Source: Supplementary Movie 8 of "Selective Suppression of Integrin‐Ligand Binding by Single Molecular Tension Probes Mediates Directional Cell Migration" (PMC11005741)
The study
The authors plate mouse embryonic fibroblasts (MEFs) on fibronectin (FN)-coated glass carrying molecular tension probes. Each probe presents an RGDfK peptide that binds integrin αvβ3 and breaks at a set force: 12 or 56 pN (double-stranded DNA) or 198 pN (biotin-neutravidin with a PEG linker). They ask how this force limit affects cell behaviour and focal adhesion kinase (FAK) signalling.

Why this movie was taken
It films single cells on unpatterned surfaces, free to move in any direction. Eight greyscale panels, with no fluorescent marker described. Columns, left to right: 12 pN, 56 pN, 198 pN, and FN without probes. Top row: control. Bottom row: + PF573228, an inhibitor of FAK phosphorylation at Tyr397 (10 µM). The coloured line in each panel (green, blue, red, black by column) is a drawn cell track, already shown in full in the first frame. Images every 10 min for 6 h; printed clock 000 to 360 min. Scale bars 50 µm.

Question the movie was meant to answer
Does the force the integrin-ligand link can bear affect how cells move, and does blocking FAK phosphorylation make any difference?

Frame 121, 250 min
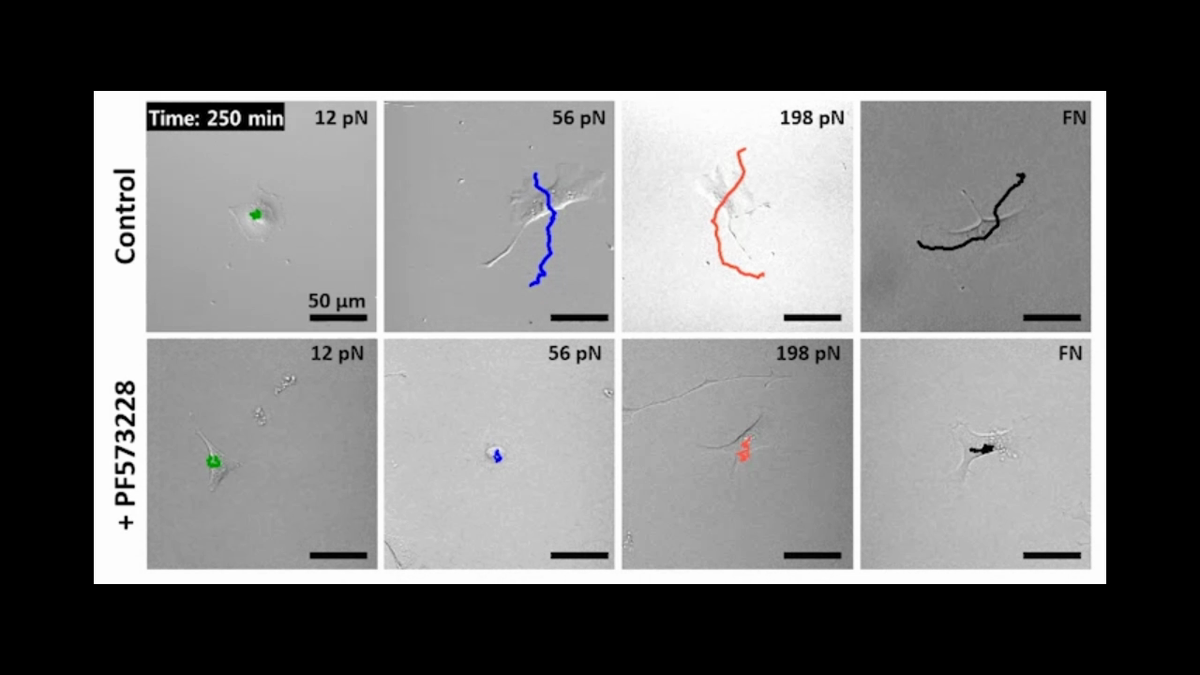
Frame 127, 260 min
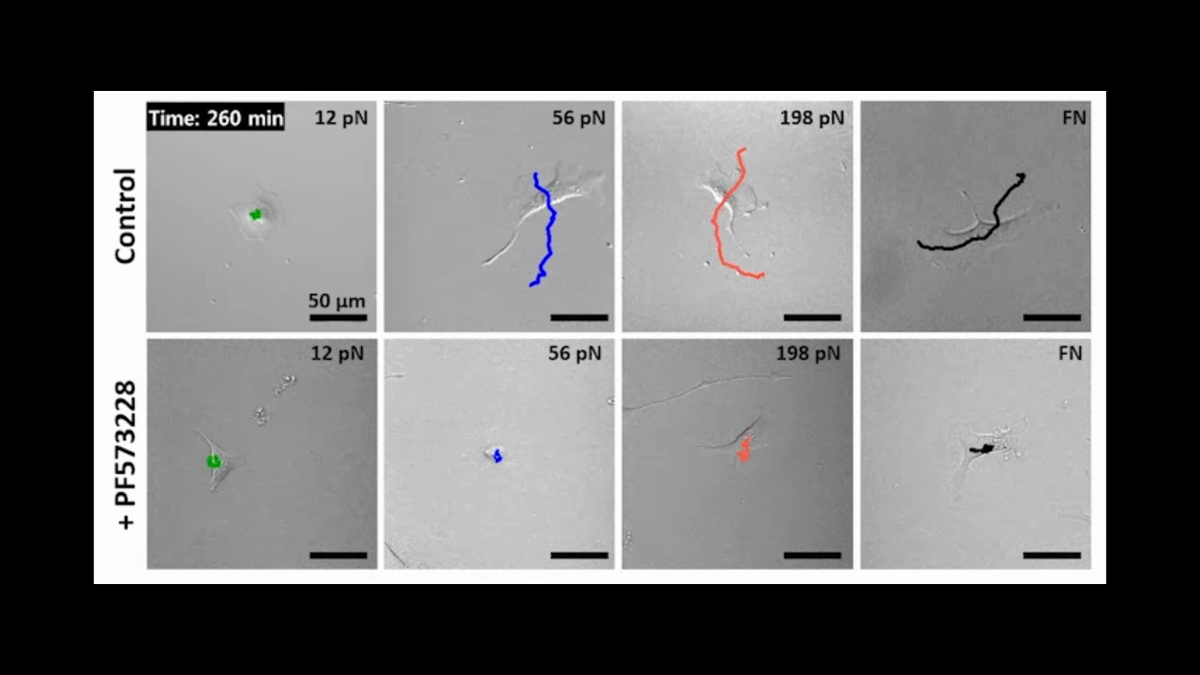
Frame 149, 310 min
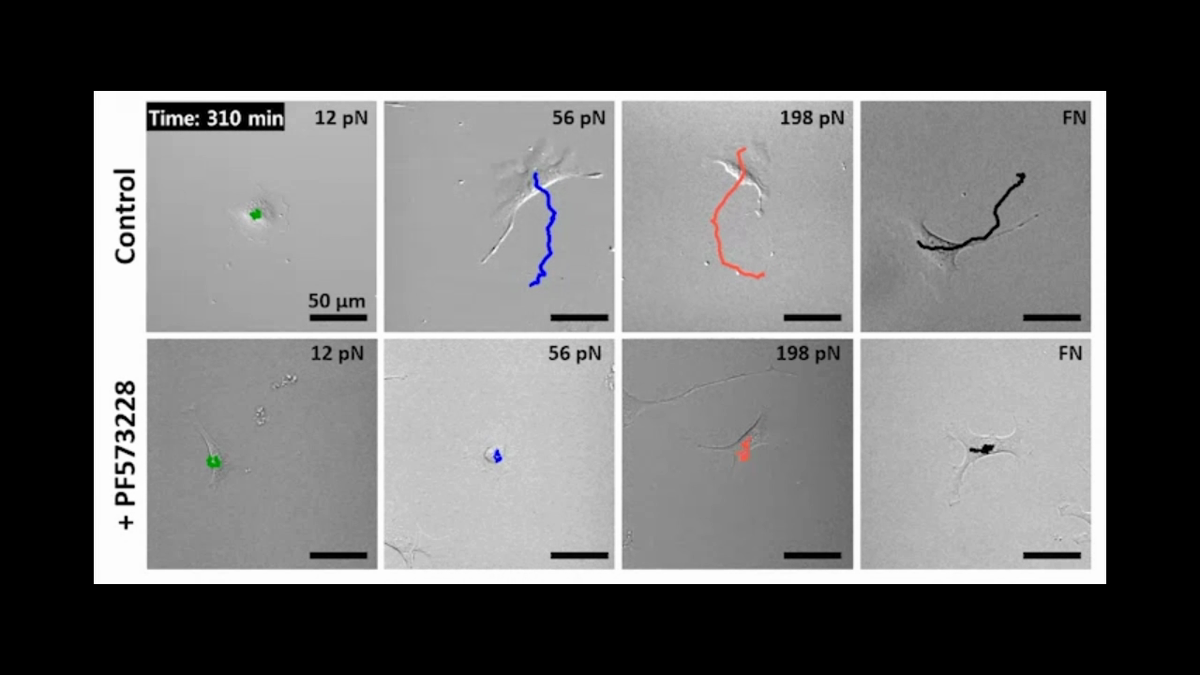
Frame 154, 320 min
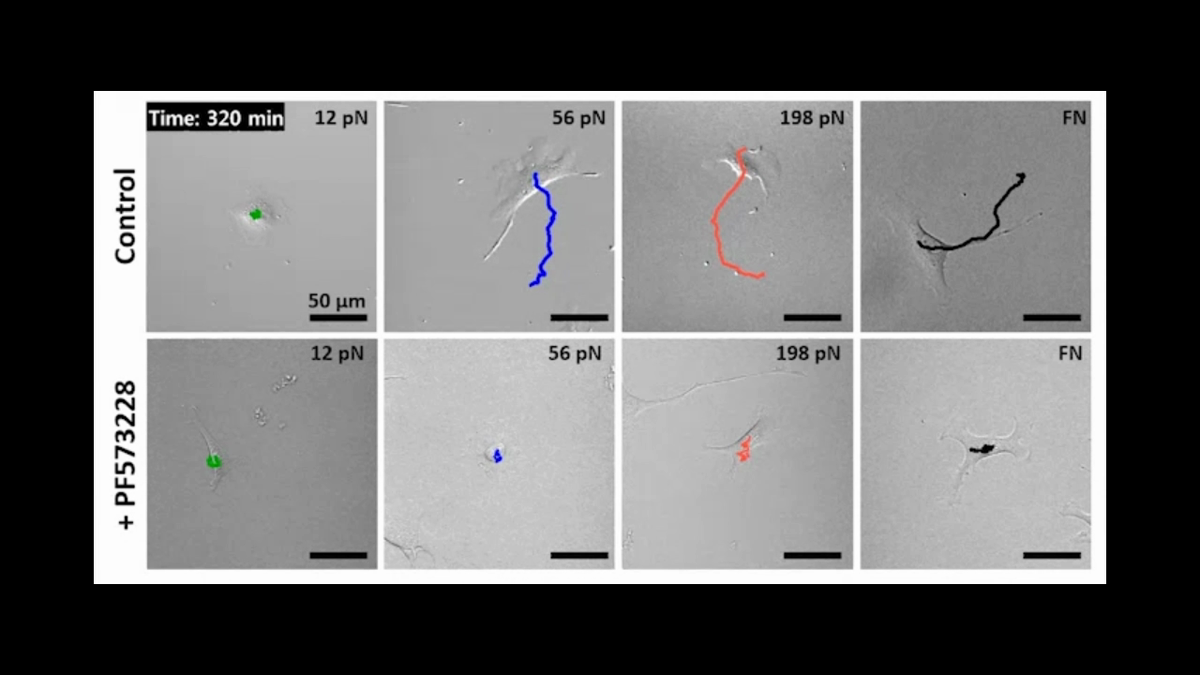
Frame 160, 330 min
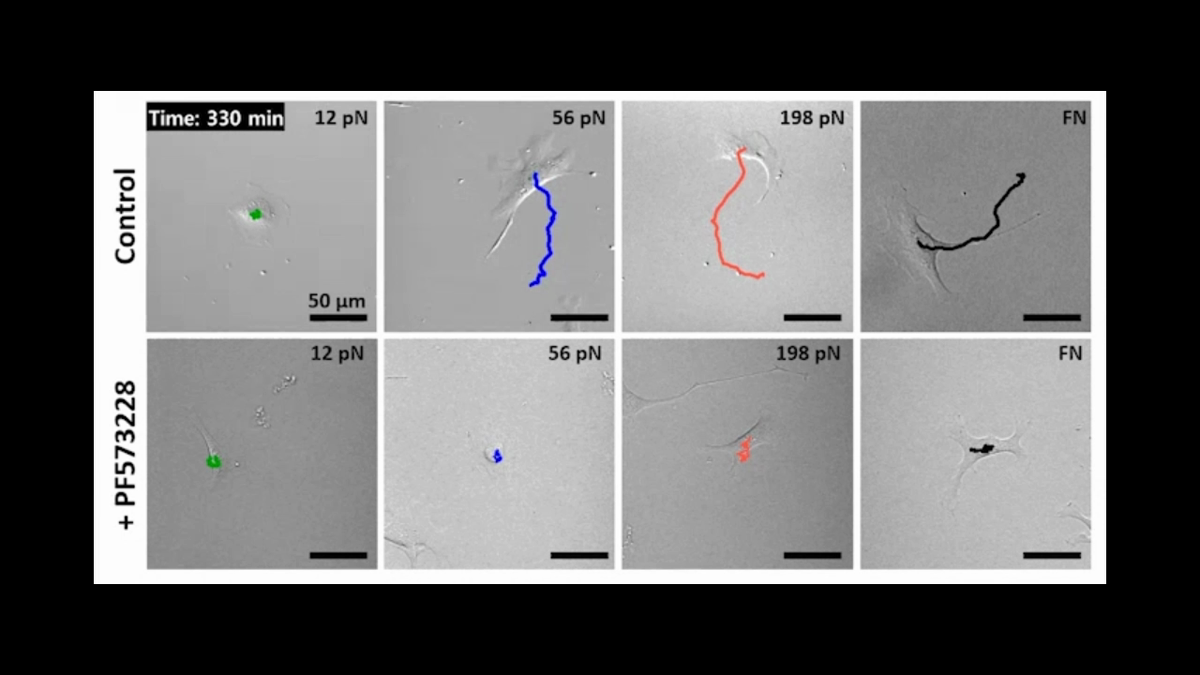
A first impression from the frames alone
A bend in the process slides back toward the body while the tip keeps advancing. Frames: the thickened bend lies near one place from about 190 to 230 min, then shifts roughly 20 µm toward the body by 360 min. Over the same period the tip gains about 20 µm, so the stretch beyond the bend grows at both ends. From about 310 min a broad region, probably the body, shows again at the panel edge, so the stretch between body and bend may be shortening. Inference: the bend may be an old adhesion or branch site that gave way and is dragged rearward, or a packet of cytoplasm moving back. With FAK inhibited the tip could then hold and extend while the middle of the process slips, which would separate protrusion from grip along one process. The notes followed only the tip and the body.

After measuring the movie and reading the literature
A kink slips backward along a cell arm
On one long thin arm of one drug-treated fibroblast, a thickened kink with a side thread moves about 22 µm back toward the cell body in two jerks, while the arm's tip first stalls and then grows mainly after the kink has stopped.

What cannot be tested comes first. This is one arm of one untracked cell, with no adhesion or membrane label, no marks on the shaft and no matched control. The cause of the movement and any role of FAK inhibition stay open.

The arm crosses the top of the 198 pN + PF573228 panel. Its bend is a thickened three-way junction with a fine side thread running toward the upper left. Debris and a neighbouring cell's process in the same panel do not drift. Two template tracks place the bend at x 714-719 until 230 min and 694 at 360 min, about 22 µm toward the body and 4 µm sideways. It moves in two jerks, about 11 µm over 230-250 min and 6 µm over 300-310 min. Thickness and shape readouts agree, with more noise.

The reader's second claim, that the tip keeps advancing meanwhile, needs narrowing. Re-measured over all frames and several thresholds, the tip stands at x 792-797 from 240 to 310 min, through both jerks, then reaches 814 by 340 min, when the bend is almost still. My own first draft described a tip recoil of about 8 µm; the repeat reduces this to 3-4 µm, near the error.

A spur nearer the body and one nearer the tip stay almost in place. During the first slip the near stretch shortens by about 16 µm and the far stretch lengthens by about as much. The bend therefore travels between two fixed points. This excludes recoil of the whole outer arm and makes simple straightening unlikely. It does not separate the two leading readings: the shaft losing grip locally and being pulled bodyward (45%), or the junction running along a resting shaft as the side thread merges with it (35%). Axon-shaft vertices move in the second way (PMC5478281).

Of three further movies opened, one has a loose analogue, a fork in Movie 7 under the same inhibitor, read by eye. The others gave none in the panels examined.

The source paper uses this movie for cell tracks. Figure 6B and the supplement still show the arm unmarked, and the passages read do not mention it. Long processes with protruding ends after FAK loss are known (PMC7463699), as are rearward-moving side protrusions (PMC2910478). What remains is a single, modest case of known process mechanics.

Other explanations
Junction travel (zippering of the side thread with the shaft, no sliding): about 35%. For: Y-shaped vertex, fixed thread end, equal exchange of length. Against: kink keeps its thickness and passes beyond the thread's anchor.
Swelling or cytoplasm packet moving back: about 10%. For: thickened point. Against: kink angle and side thread go with it.
Sideways swing or straightening only: about 5%. For: slopes change. Against: 25 px along the arm, 5 px across; kink sharpens.
Recoil of the whole outer arm after a distal release: about 3%. Against: tip and distal spur nearly fixed.
Drift or display artefact: about 2%. Against: debris and neighbour cell fixed.
FAK-inhibitor-specific split of tip protrusion and shaft grip: not testable, n = 1. The tip stalls during 2 of 2 jerks and grows when the bend is nearly still, which speaks against simultaneous opposite motion.

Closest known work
Nearest by cell type: PMC7463699 (opened, passages). FAK-depleted Rat2 fibroblasts form long bipolar processes with protruding ends. Same: long arm with active tip when FAK is low. Differs: knockdown, mass distribution, no moving branch point in the passages read.
Nearest by mechanics: PMC5478281 (opened, passages). Vertices between axon shafts move about 1 µm/min and come to rest. Same: Y-vertex moving along thin processes. Differs: two neuronal axons, no tip growth.
PMC2910478 (opened, passages): lateral filopodia move rearward and merge while the front protrudes. Differs: broad lamellipodium, minutes.
PMC11900186 (not opened, abstract opening): branched retraction fibres under tension; about bulging.
Left as new: only the combination, in one drug-treated fibroblast arm, of a jerky bodyward junction and later tip growth.

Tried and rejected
Distal-release recoil, my first-draft explanation, was tested and dropped. The tip readings of a check at 220-230 min were too far right. Clock differencing missed most steps. The minimal-cost trace and the distal spur tracker locked onto the printed label. The first tip detector returned nothing because its noise region held the scale bar. Distal spur template scores are low at many times (0.41-0.85). The proximal spur tracker jumps to 666 from 290 min, so no later shortening is claimed. The Movie 7 fork is read by eye in a ratio image whose lobes come and go.

